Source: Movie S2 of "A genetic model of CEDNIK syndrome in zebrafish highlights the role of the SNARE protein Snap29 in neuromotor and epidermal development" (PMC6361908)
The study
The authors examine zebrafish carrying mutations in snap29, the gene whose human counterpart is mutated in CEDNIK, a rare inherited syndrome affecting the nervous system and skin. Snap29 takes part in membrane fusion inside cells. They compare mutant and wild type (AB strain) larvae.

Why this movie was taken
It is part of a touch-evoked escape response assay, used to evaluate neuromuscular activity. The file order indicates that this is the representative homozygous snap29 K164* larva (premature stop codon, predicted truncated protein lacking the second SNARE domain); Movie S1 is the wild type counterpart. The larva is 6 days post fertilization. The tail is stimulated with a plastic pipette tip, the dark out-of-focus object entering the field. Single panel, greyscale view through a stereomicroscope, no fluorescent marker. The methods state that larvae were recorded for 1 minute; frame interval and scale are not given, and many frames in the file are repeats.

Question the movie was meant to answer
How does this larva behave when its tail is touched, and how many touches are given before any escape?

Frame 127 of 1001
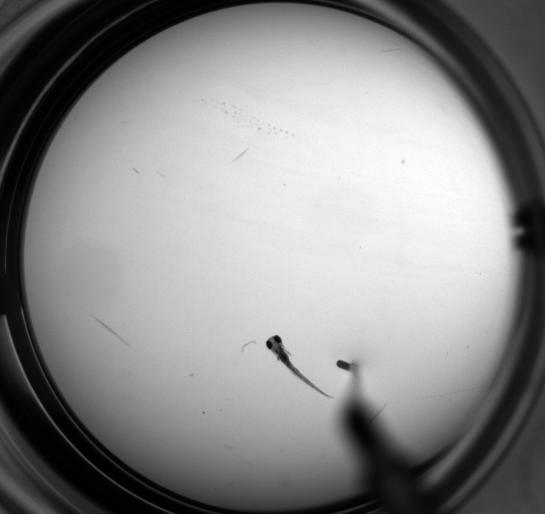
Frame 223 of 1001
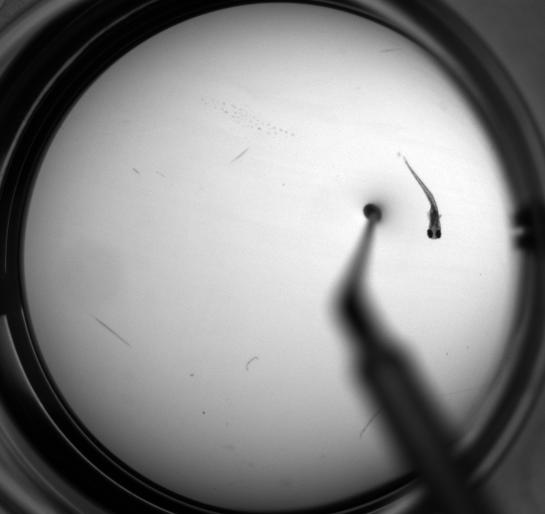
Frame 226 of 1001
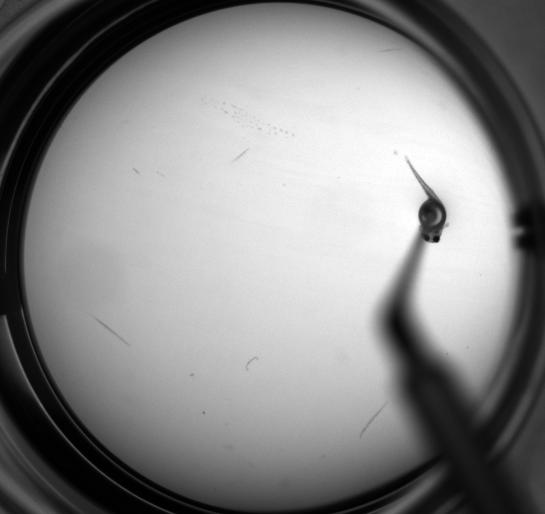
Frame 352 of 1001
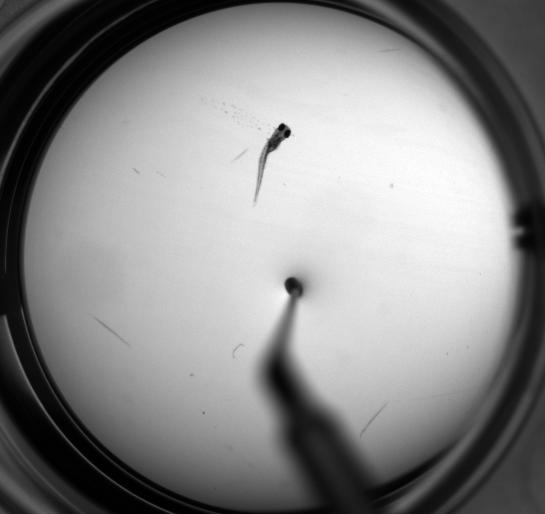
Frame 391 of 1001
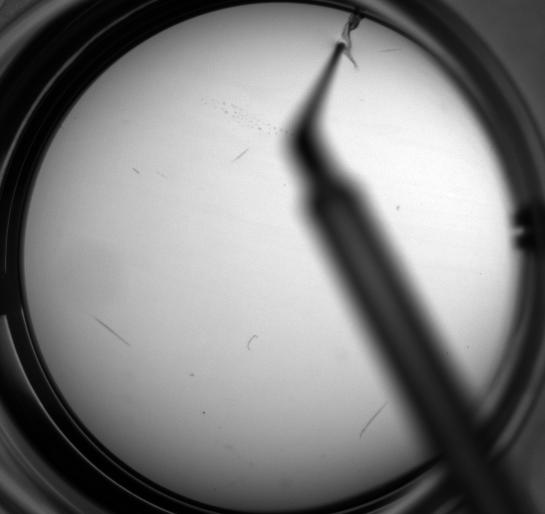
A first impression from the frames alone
The larva rests with its body bowed to the right, even between swims. In nearly every sampled quiet frame the tail deviates to the larva's own right of its head-trunk line. This holds whatever compass direction it faces and whichever side the pipette is on: facing down at 223 and 971, up at 496 and 514, left at 742-745 and 940, right at 718. Frame 1 is almost straight and 200 nearly so, so a rigid fixed curve is unlikely. The only clear leftward bow is at 486, during an active swim off the wall. The notes mention a 'gently curved' tail but not that the sign is constant. The bow matches the side of the turn bias, so one cause could serve both: stronger right axial tone, weaker left muscle, incomplete relaxation after a right bend, or a mild spinal curve. The single animal prevents any link to Snap29.

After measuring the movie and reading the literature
One mutant larva always rests bent rightward
In one film of one zebrafish larva lacking normal Snap29, the body is bent about 20 degrees to the animal's own right in all 17 pauses that could be measured and usually straightens a little as the pause goes on, while one wild type larva filmed in the same set-up rests almost straight.

What could not be tested comes first. Only one mutant and one wild type larva were filmed in this assay, and nothing in the film shows muscle, nerve or skeleton. The cause of what follows, and any link to Snap29, is therefore open.

A healthy six-day zebrafish larva lies nearly straight between swims. This snap29 mutant did not. I traced its midline where it could be separated from pipette and wall, 172 of 501 sampled frames, and measured the angle between the front of the body and the hind tail. In 90 of 90 resting frames, forming 17 of 17 pauses, the tail pointed to the larva's own right, by a median of 19 degrees and never less than 8. This held facing up, down, left or right, with the pipette on either side, and in 70 of 70 resting frames with the pipette well clear. The wild type larva, measured the same way, averaged near zero, 8 pauses right and 5 left. Mirroring and threshold tests behaved as they should. Frames that could not be traced were viewed in a sample: about six looked right-bent, none clearly left, the rest unreadable.

The bow is not simply rigid. Taking every eligible pause, 13 of 16 eased toward straight, 11 by more than 3 degrees; the wild type showed none of 8. Two mutant pauses were flat and one, 349-369, deepened. The larva also turned almost only rightward: 20 to 0 by head axis, 20 to 2 by whole-body axis, against 10 to 10 by head axis in the wild type. A bent body may itself cause this steering.

The strongest rival is a balance reflex: larvae rolled to one side bend near the swim bladder, and keep bending if the bladder is deflated. These mutants lack an inflated bladder. Most averaged head views look upright, but three pauses look rolled, and one weak eye measure does follow the bend. Mild roll is not excluded.

The paper scores only the number of touches before escape. Fig. 4C shows this larva without remark on posture, and a dorsal mutant in Fig. 2A looks straight, so the bow is probably not present in every mutant. The nearest opened paper, PMC10006170, describes a bend whose side follows tilt. What remains new is one constant side in one animal.

An ordinary crooked or poorly balanced individual remains possible. Dorsal and side films of several mutants and siblings, with and without anaesthetic, would decide.

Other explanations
1. Fixed structural curve alone: about 15%. For: one sign in 17/17 pauses, minimum +8. Against: changes of 11-19 deg inside single pauses (117-135, 159-177, 657-667).
2. Vestibular body bend to a roll tilt (PMC10006170): about 20% as main cause. For: it bends the body near the swim bladder and continues in bladder-deflated larvae; mutants lack an inflated bladder (Fig. S3A); pauses 1-17, 29-37 and 349-369 look somewhat rolled; eye darkness asymmetry correlates weakly with bend (rho 0.32, p 0.002, autocorrelated frames). Against: heads look upright in most pauses with bends of 13-27 deg; the rolled-looking pauses hold both the smallest and largest bends; eye-area asymmetry does not track bend (rho -0.27, p 0.30, one failed value included). The test is weak: my judgement is that a small roll would be missed at this resolution.
3. Slow relaxation on both sides, as in accordion-type mutants: about 5%; it does not alone explain one constant side.
4. Dorsoventral curve seen on a rolled fish: about 3%; most heads look upright.
5. Tracking, camera, pipette or optical artefact: under 2%. If the camera mirrors the image, right and left swap but constancy remains.

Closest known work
Nearest: PMC10006170 (opened). Same = sustained sideways trunk bend near the swim bladder, without swimming, continuing when the bladder is deflated. Differs = evoked by roll, side follows the tilt, not a constant side. Left as new: one constant side through a whole film, easing within pauses, in a snap29 mutant, n=1.
PMC5606998 (opened): one-sided otolith trapping gives a tail deflection that returns gradually; imposed stimulus.
PMC8685292 (opened), PMC7054361 (search result only): individual larvae with lasting turn bias; no resting bow in the passages read.
PMC11395142 (opened): SERCA1 accordion mutant, impaired relaxation, curved tail, no swim bladder; no constant side in the passages read.
PMC6789041 (search result only): Snap29 mutant mice with neurological defects; nothing on a lateral bow in the abstract opening.

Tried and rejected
First head marker (darkest pixels) slipped onto the trunk in the wild type; replaced and both movies re-measured. The first relaxation test used six chosen pauses (rho -0.83); replaced by all 16 eligible pauses, which is weaker but still positive. Exponential fit unconstrained; no time constant claimed. Eye-area measure failed for the wild type and one mutant pause. Bend grows through the film (rho about 0.6, p 0.01), but later pauses differ in length and in time since swimming, so fatigue is not claimed. Time per frame could not be fixed. Simple copying of the last sampled bend was rejected by frames 485-487 and 155-157.

